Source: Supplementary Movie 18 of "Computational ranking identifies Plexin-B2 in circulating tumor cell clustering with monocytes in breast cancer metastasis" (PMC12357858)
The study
The authors ask whether the transmembrane protein Plexin-B2 (PLXNB2) and its semaphorin ligands affect how breast cancer cells gather into clusters, using gene knockout, siRNA knockdown, live imaging and mouse models.

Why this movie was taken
It is one of four conditions in a test of PLXNB2 together with the ligand SEMA4C. It shows human MDA-MB-231 breast cancer cells with PLXNB2 knocked out by CRISPR/Cas9 and treated with SEMA4C siRNA; the other conditions, filmed separately, are control or knockout cells with control or SEMA4C siRNA. In this assay, trypsinized cells are dispersed and plated at 20,000 per well in non-adhesive, PolyHema-coated 96-well plates and imaged in an IncuCyte. Tumor cells are green, probably from the lab's Luc2-eGFP label (not stated for this panel); green marks cells, not PLXNB2 or SEMA4C. Single panel, 9 frames. No clock is printed and the frame interval is not given. Scale bar 300 µm; field 1.70 x 1.27 mm.

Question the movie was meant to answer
How does the arrangement of suspended tumor cells with both proteins depleted behave over time?

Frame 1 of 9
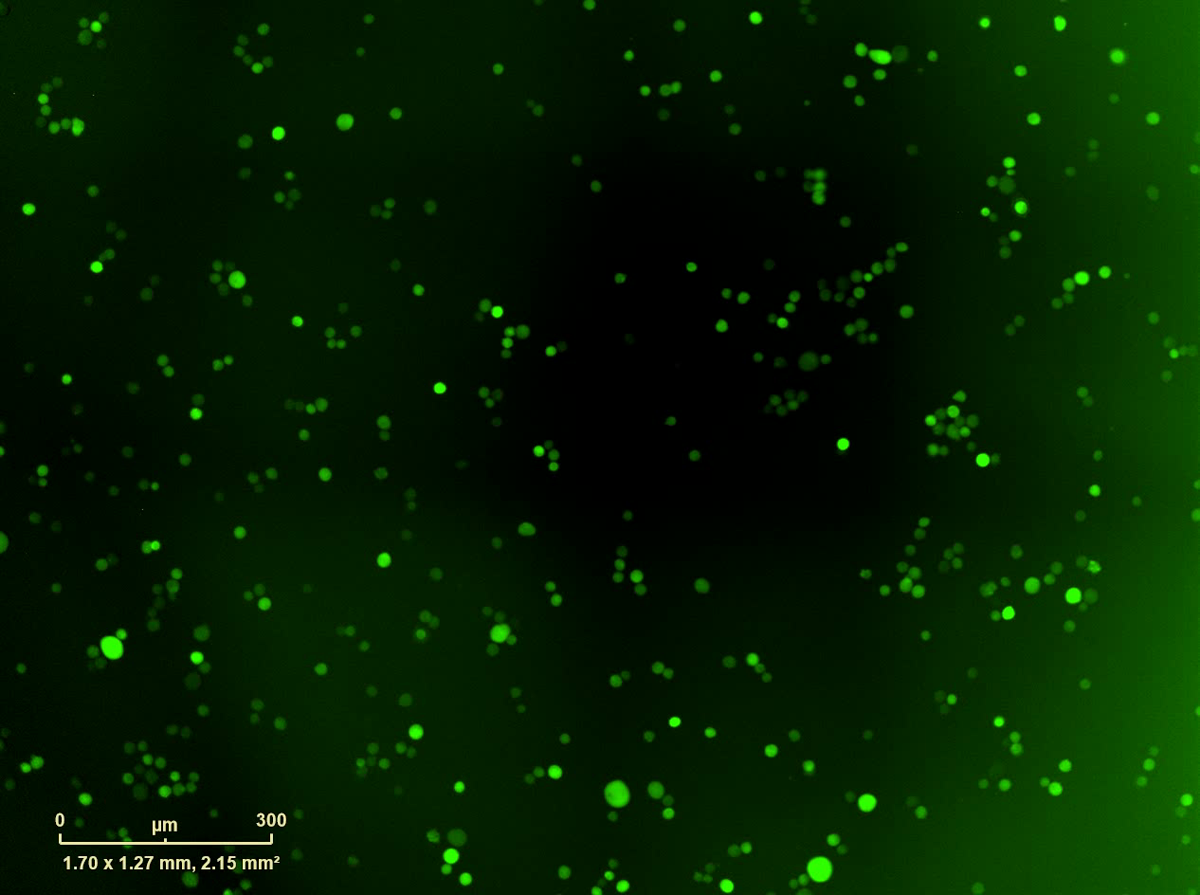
These MDA-MB-231 cells, a mesenchymal-like, triple-negative breast cancer line, have just lost their matrix anchorage and must rely on contacts with each other. The PolyHema coating denies integrins a substrate, so cells that meet can either hold on or stay separate, much as tumor cells do in blood, where clusters are known from other work to seed metastases more efficiently than single cells. MDA-MB-231 cells make little E-cadherin, so other surface proteins probably contribute much of their adhesion. SEMA4C is a membrane semaphorin that can bind Plexin-B2 on a neighbor, and plexin signaling is known to act on Rho- and Rap-family GTPases that control actin and adhesion. Here the receptor is knocked out and the ligand knocked down, so the test is how much aggregation remains.

The population is still mostly dispersed: cells are round, about 15 µm across and without spread edges, as expected after trypsin. Many are single; others form pairs, short chains and loose groups whose members keep distinct outlines, often with gaps, so proximity here need not mean adhesion. A few cells reach 30 µm or more and may be polyploid, though tight unresolved doublets are possible. Their varied brightness probably reflects label expression and focal depth.

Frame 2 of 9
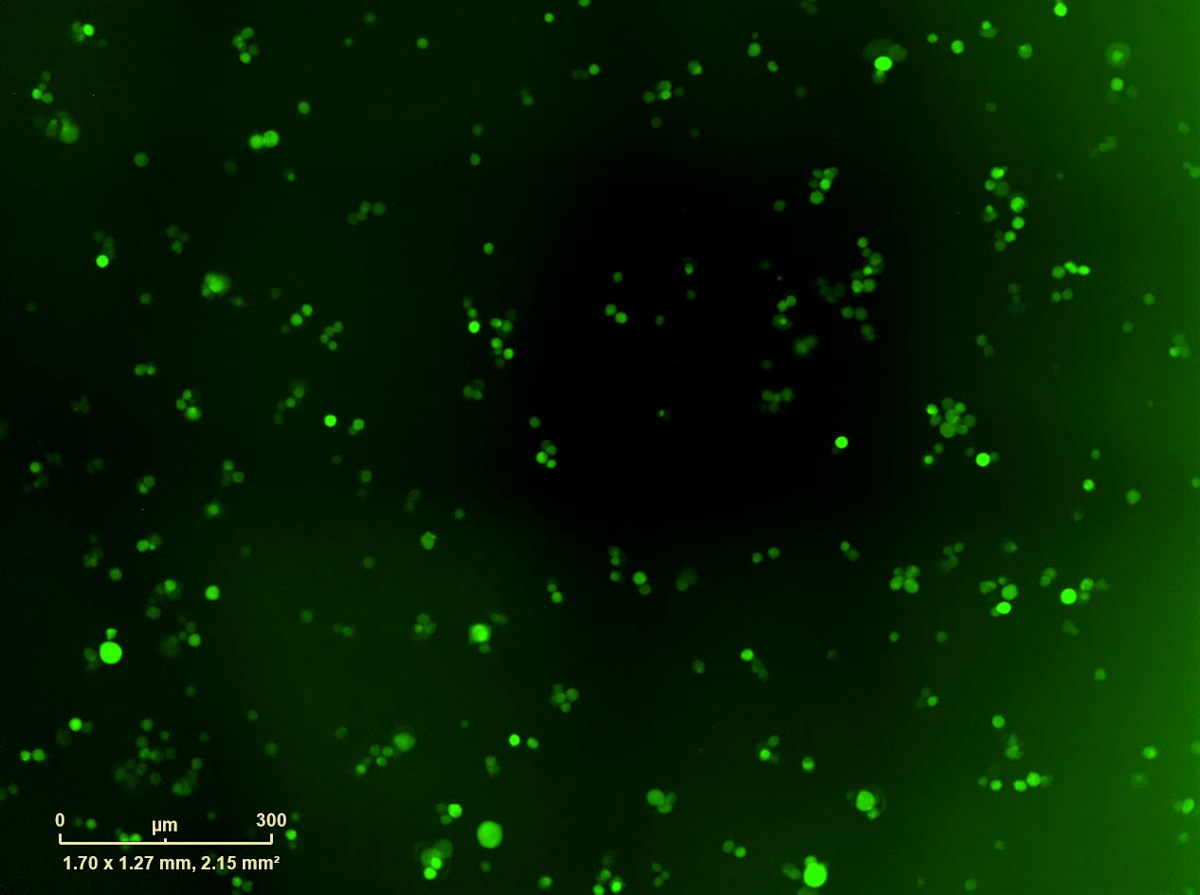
Dispersed cells are beginning to aggregate locally despite loss of PLXNB2 and SEMA4C siRNA, so initial contact does not require both proteins at normal levels. Several loose groups have drawn in: separate neighbors now touch or overlap as pairs, trios and compact knots of four to six, and the cells beside the large bright cell at the upper left have closed onto it. The gathering is patchy, since about half of the cells that can be resolved still have no neighbor within 25 µm, as before.

With no substrate to crawl on, cells probably meet mainly by settling, medium drift and rolling, then hold through remaining adhesion molecules. This is a mobile phase: only about a quarter of cells are found where a cell sat before, and a very large cell near the bottom appears to have traveled about 185 µm, leaving former neighbors to form a knot without it. Passive crowding could explain some of the contacts.

Attachment is uneven. One bright cell beside the largest right-hand group has stayed almost in place without joining it, and other groups remain open. Most members still keep round, separate outlines, so the contacts look limited. Hazy edges on some knots may mean cells are stacking out of focus.

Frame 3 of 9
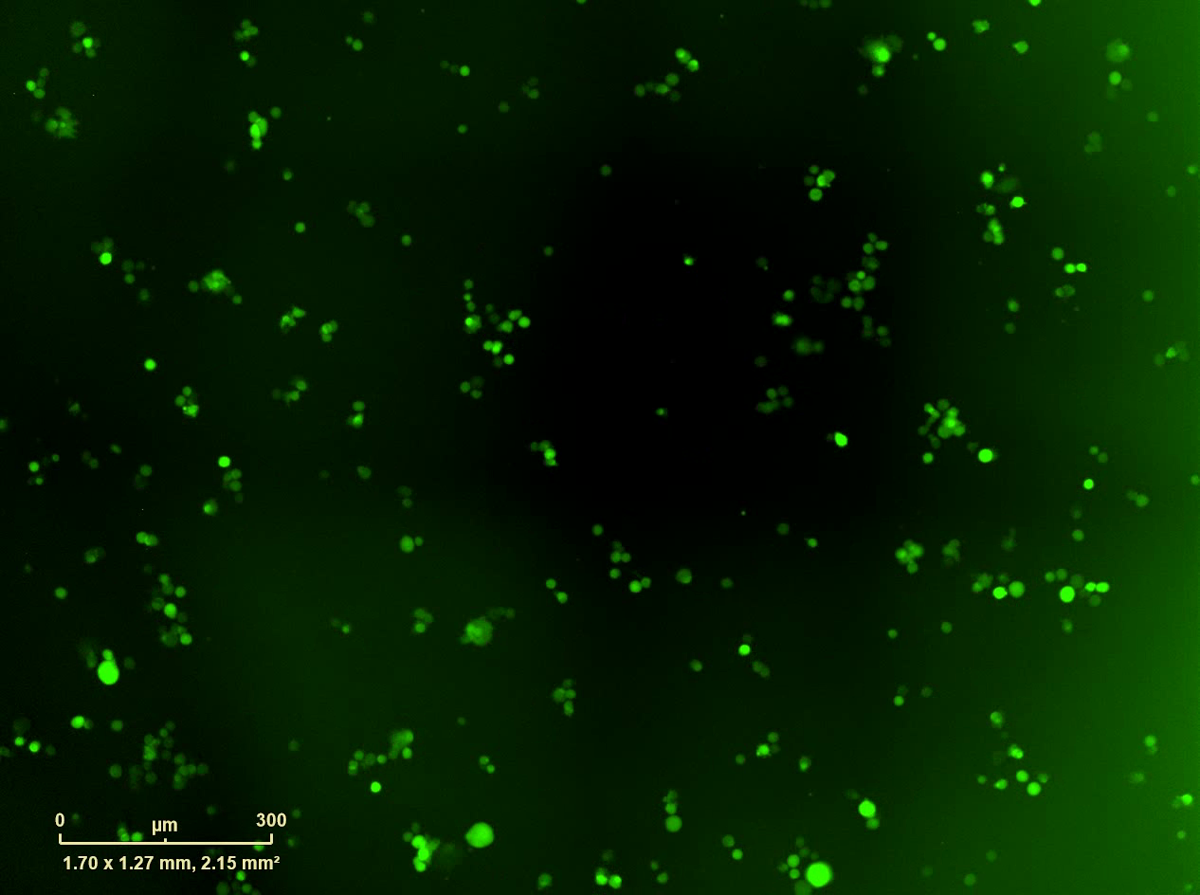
Clusters are growing mainly by small groups meeting and joining, but most of the joined cells do not consolidate. On the left, two neighboring groups have come together into an irregular column of about eight cells, still round and with visible gaps. Groups of two or three elsewhere have also gained neighbors. A few contacts look firmer: the large bright cell left of the lower center now sits in a broad, scalloped knot whose members are hard to separate, though stacking out of focus could exaggerate this.

Contacts elsewhere remain changeable. A compact knot near the bottom has opened into a short chain, several bright single cells have shifted or cannot be matched between frames, and the cell beside the largest right-hand group is still unattached. Such rearrangement suggests weak bonds that let cells roll over one another, probably without enough adhesion and cortical tension to flatten interfaces. Whether that reflects loss of PLXNB2 and SEMA4C, or simply early aggregation in this line, requires the control conditions.

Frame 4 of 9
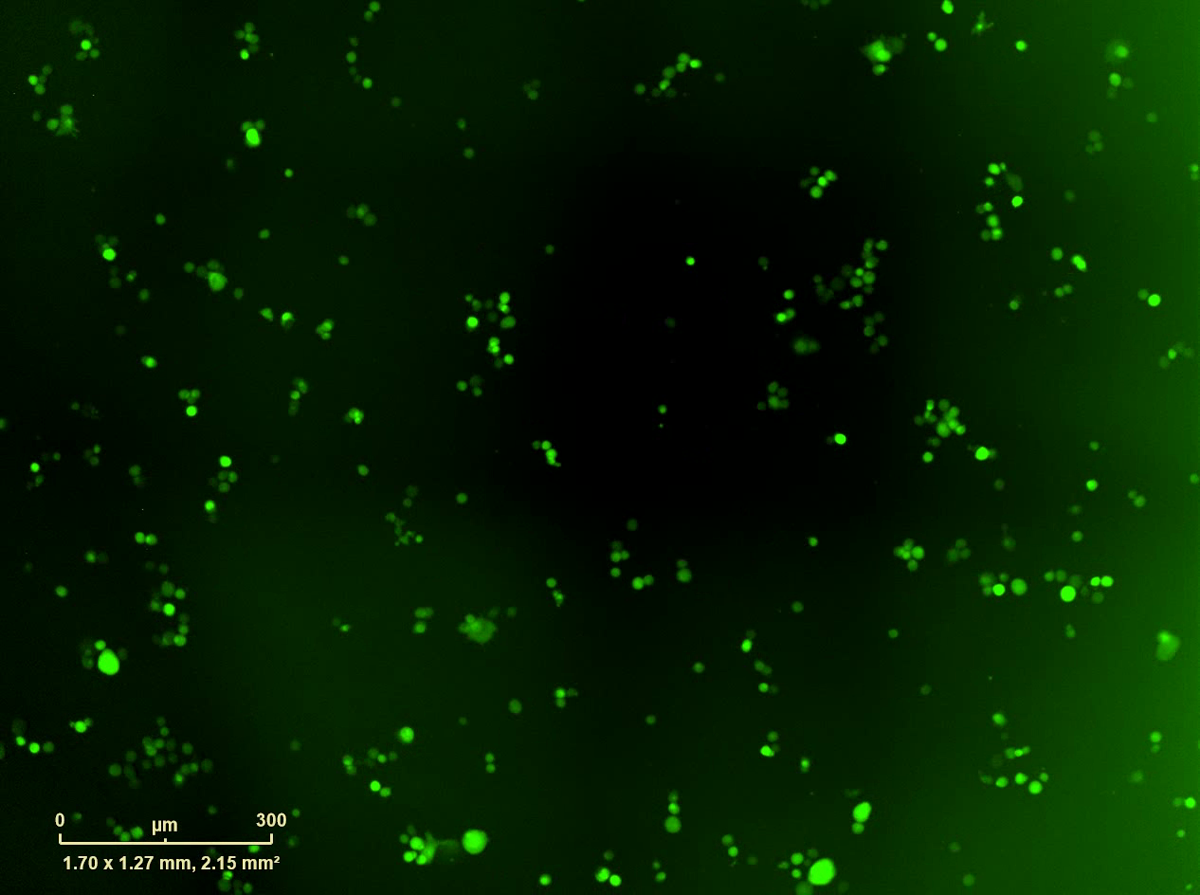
Aggregation has slowed to a balance of joining and loosening, so these cells with both proteins depleted are rearranging more than consolidating. About 60% of cells now stay where they were, up from under 40% in the previous interval. Two small groups near the upper middle have linked into a diagonal chain of six or more cells, but the knot above the scale bar's right end has opened into separate round cells. The left-hand column persists with gaps, and the bright cell beside the largest right-hand group remains outside it, with only small dim neighbors of its own. Loose contact is partly a trait of this line, whose spheroids are known to adhere loosely (PMC13116449), and sharper focus may make some groups look looser.

The broad, scalloped knot holds together, so more stable association is possible. Near the bottom, the very large cell has come about 13 µm closer to a knot, with a dim body between them; this is probably a cell below or above the focal plane, since a dim body already lay there in frame 3. Left of center, a bright cell has given way to a string of small, dim bodies, while its small neighbor is still in place. The site keeps most of its fluorescence, so the cell may have blebbed or broken into lobes; apoptotic fragments or drifting debris are also possible.

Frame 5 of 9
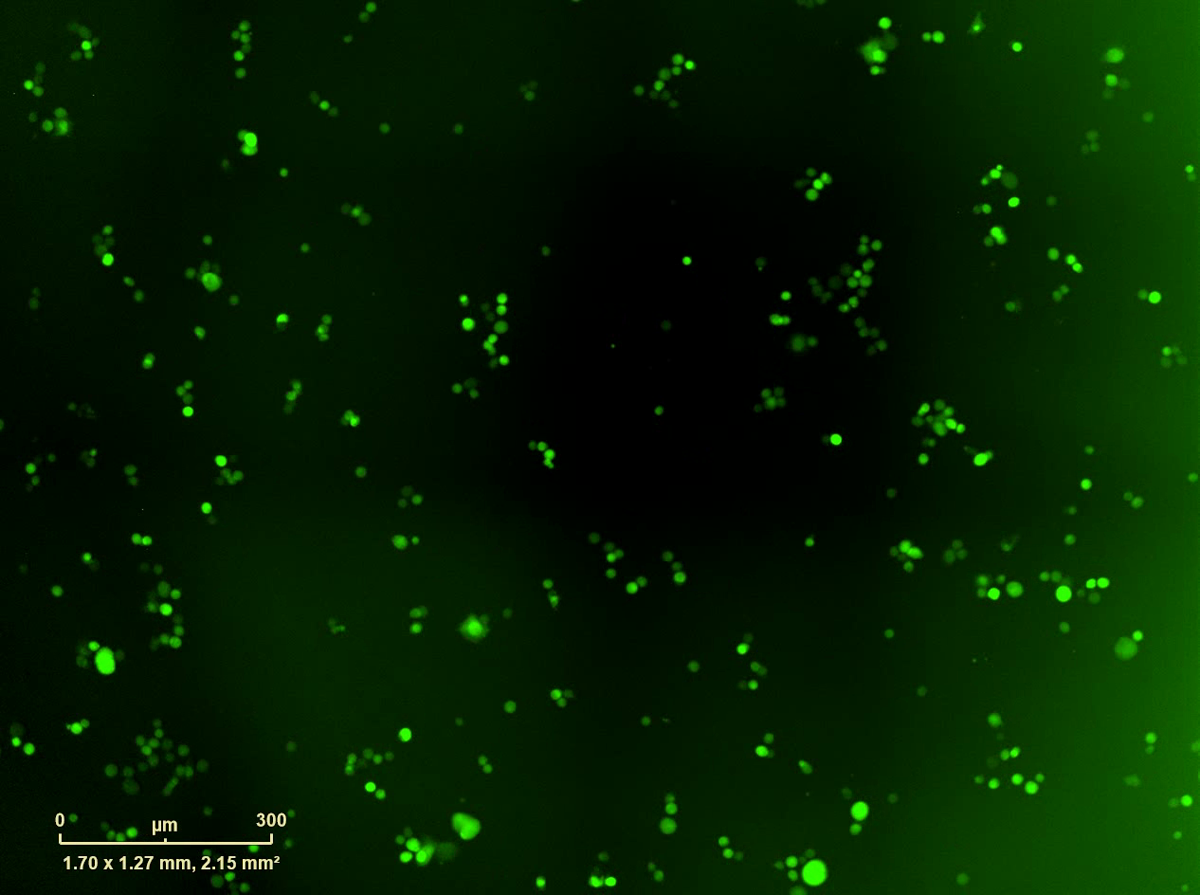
These cells with both proteins depleted remain mostly in loose associations, with local reshaping but little net cluster growth. Nearly four in five cells stay within half a cell width of their earlier place, so new meetings are becoming rare. The left-hand column still has gaps, and a knot near the upper left has opened into a chain, so many contacts still permit rolling apart. Yet some are stronger: near the lower right, a very large cell and its small bright partner appear to have moved about 60 µm together while nearby groups barely shifted. The broad, scalloped knot persists; its bright core is clearer and its outline a little smaller, but a turn of the knot or a change of focus would explain that as well as contraction.

Near the bottom, the very large cell has moved roughly 20 µm away from its knot and now shows two lobes, so it may be a doublet, while the dim body stays beside the knot as a rounded cell. The bright cell beside the largest right-hand group still has not joined; a dim, drawn-out neighbor now points toward the group from its side. Left of center, a round bright cell is back beside the same small neighbor, with the site's earlier brightness, so reversible blebbing or deformation fits better than apoptosis, though another cell could have drifted in.

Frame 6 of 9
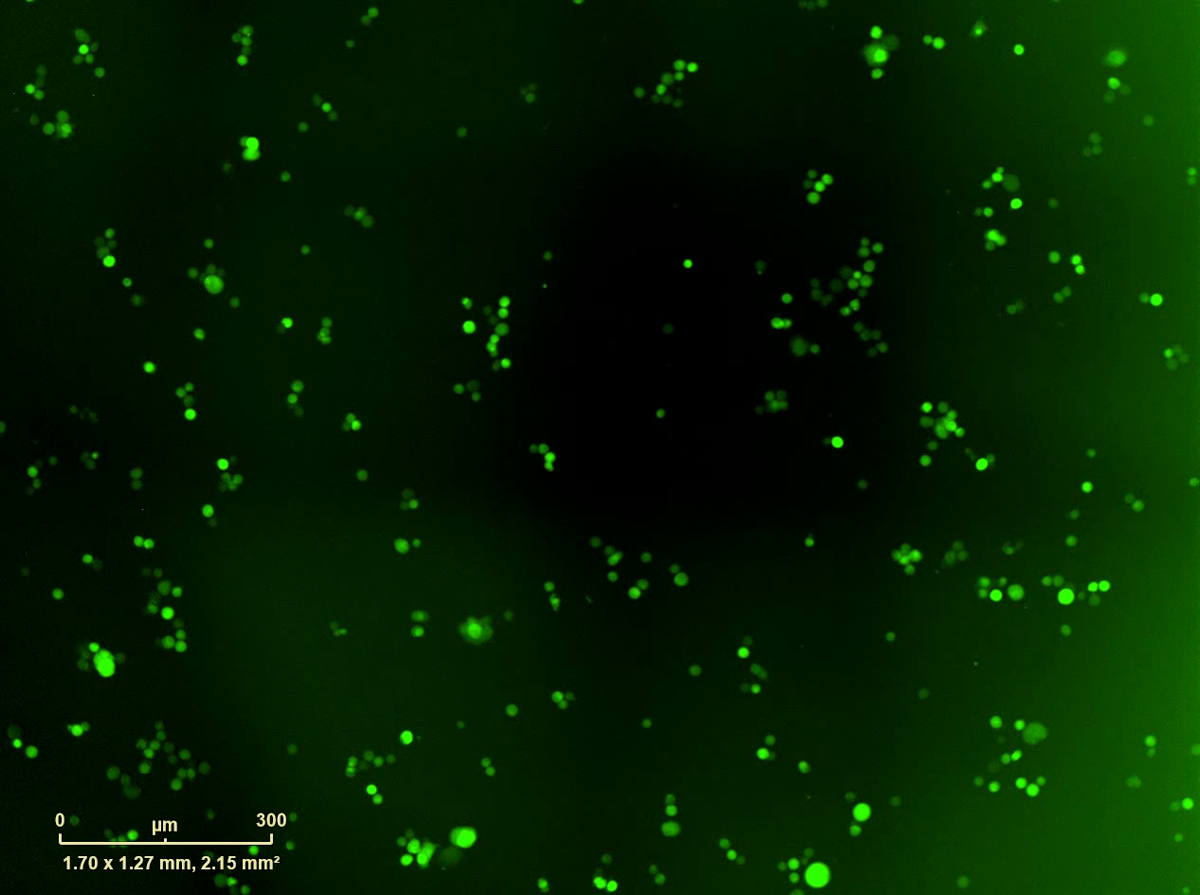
Most of these cells with both proteins depleted hold their positions, and their loose groups neither grow much nor compact: close to nine in ten cells are found within half a cell width of their earlier place. The clearest exception supports the firm pair noted earlier: the very large cell and small bright partner near the lower right are gone from their previous site, and a matching pair now sits about 175 µm away beside the open group below. The partner is now on the opposite side, so the two probably rolled or drifted together while staying attached. Their neighbors have not closed around them, so arrival has not yet produced a cluster.

Weak contacts still exchange members. Near the center, one cell of a trio appears to have left it and moved about 30 µm toward the adjacent chain, and a bright cell at the edge of the largest right-hand group has separated slightly. Near the bottom, the very large lobed cell has come back about 13 µm and now touches the dim cell at the edge of its knot, a small gain in that group. The bright cell beside the largest right-hand group keeps its dim neighbors but not the group itself. The broad, scalloped knot persists, so some stable adhesion remains.

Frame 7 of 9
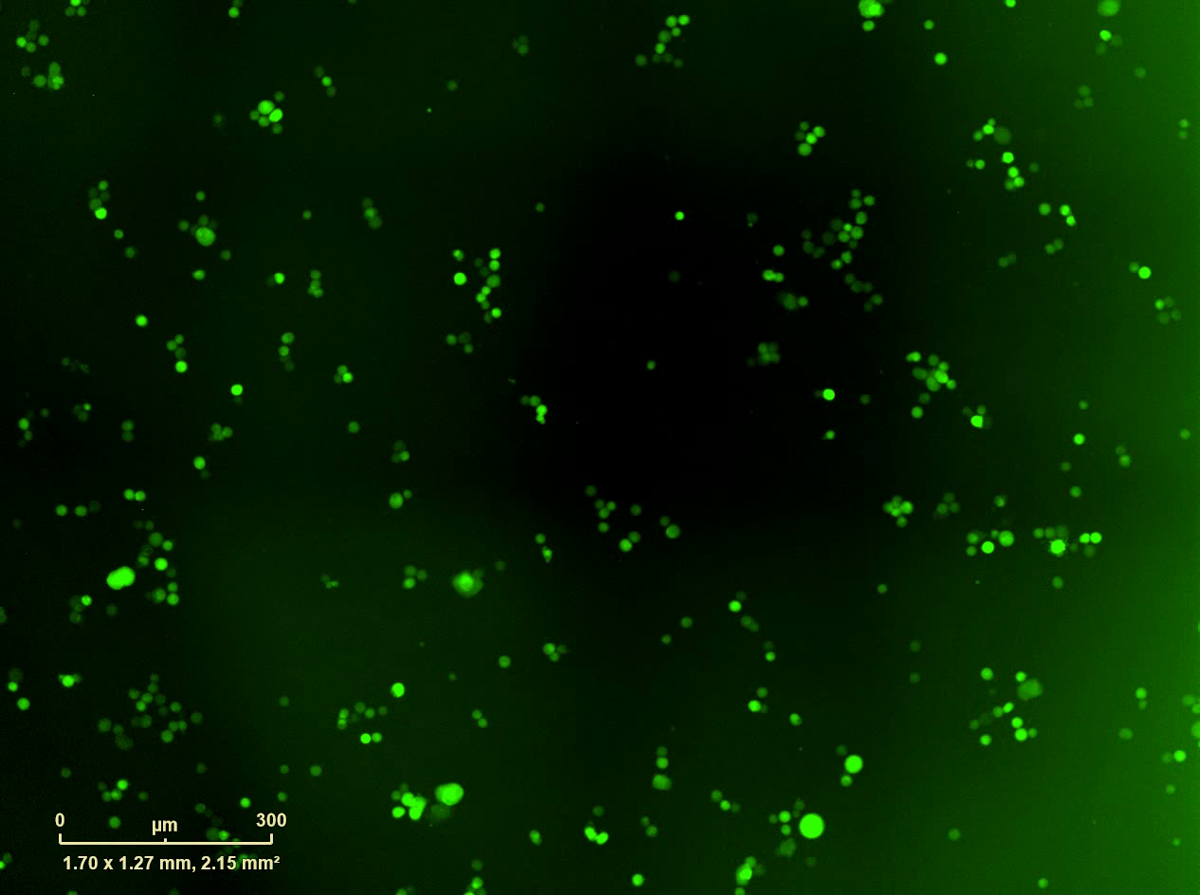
These cells with both proteins depleted keep swapping partners, and pieces of groups move as units, so contacts both hold and fail. Most of the population shifts together by about 70 µm, as expected from a plate or stage offset; the rest are real relative movements, and more cells make them than in the previous interval, so handling of the plate may have jostled weakly held cells. The very bright, large doublet or lobed cell at lower left has moved roughly 60 µm toward the gappy column, leaving its smaller, dimmer neighbors behind. Its own parts stayed together while those outer contacts gave way. A bright cell that had sat on top of a small group since frame 3 has likewise left it, moving about 50 µm away with a small dim partner, while the group beneath remains intact.

Elsewhere, movement builds groups. A bright upper-left knot now sits against a formerly isolated cell and resolves into five or six members, and a small upper-right knot has reached a single cell to form a chain. Such moves of about 40–45 µm probably reflect rolling or medium drift, since the cells have no substrate to crawl on. The new assemblies remain scalloped rather than compact, while the broad knot persists and the bright cell beside the largest right-hand group still has not joined.

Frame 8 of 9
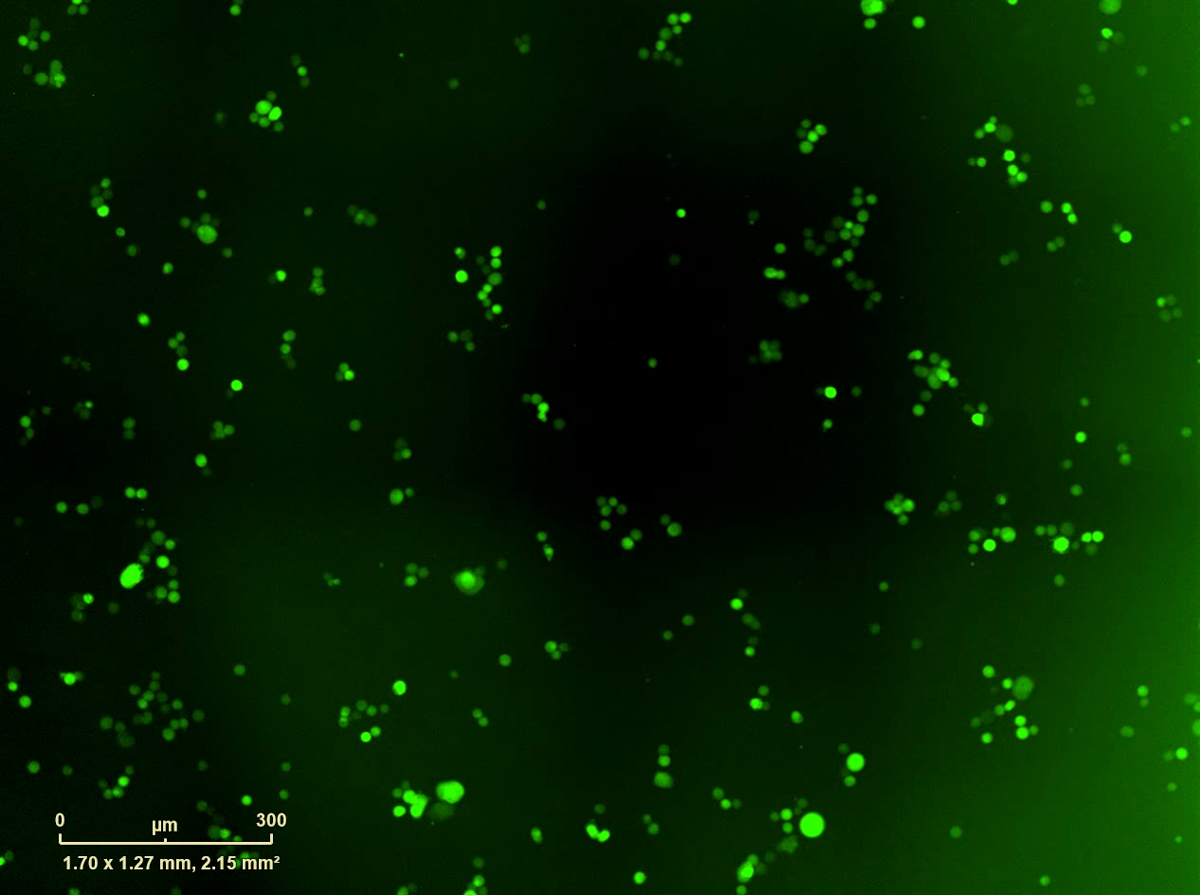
These cells with both proteins depleted stay largely locked in their existing loose groups, with a few small gains and no broad growth of clusters; close to nine in ten are again found within half a cell width of their earlier place. The very bright doublet or lobed cell at lower left has turned and come roughly 10 µm nearer the gappy column, so it is now almost touching, yet the column has not closed around it. In the open group below center, a single cell that lay beside the upper part has probably joined it, closing about 20 µm, and the outlying dim cell at the top has drawn in, while the bright pair beneath is unchanged. This is slow recruitment of near neighbors rather than compaction.

Small assemblies can survive movement. A bright cell near the right edge and its dim neighbor seem to have shifted about 55 µm together, and a small upper-left trio also appears displaced as a unit. Medium drift or rolling probably moves them, while residual adhesion holds them. Most groups still show round, separate members, and the bright cell beside the largest right-hand group remains outside it. With so few cells moving far enough to meet, scarce encounters probably limit growth at least as much as weak contacts do.

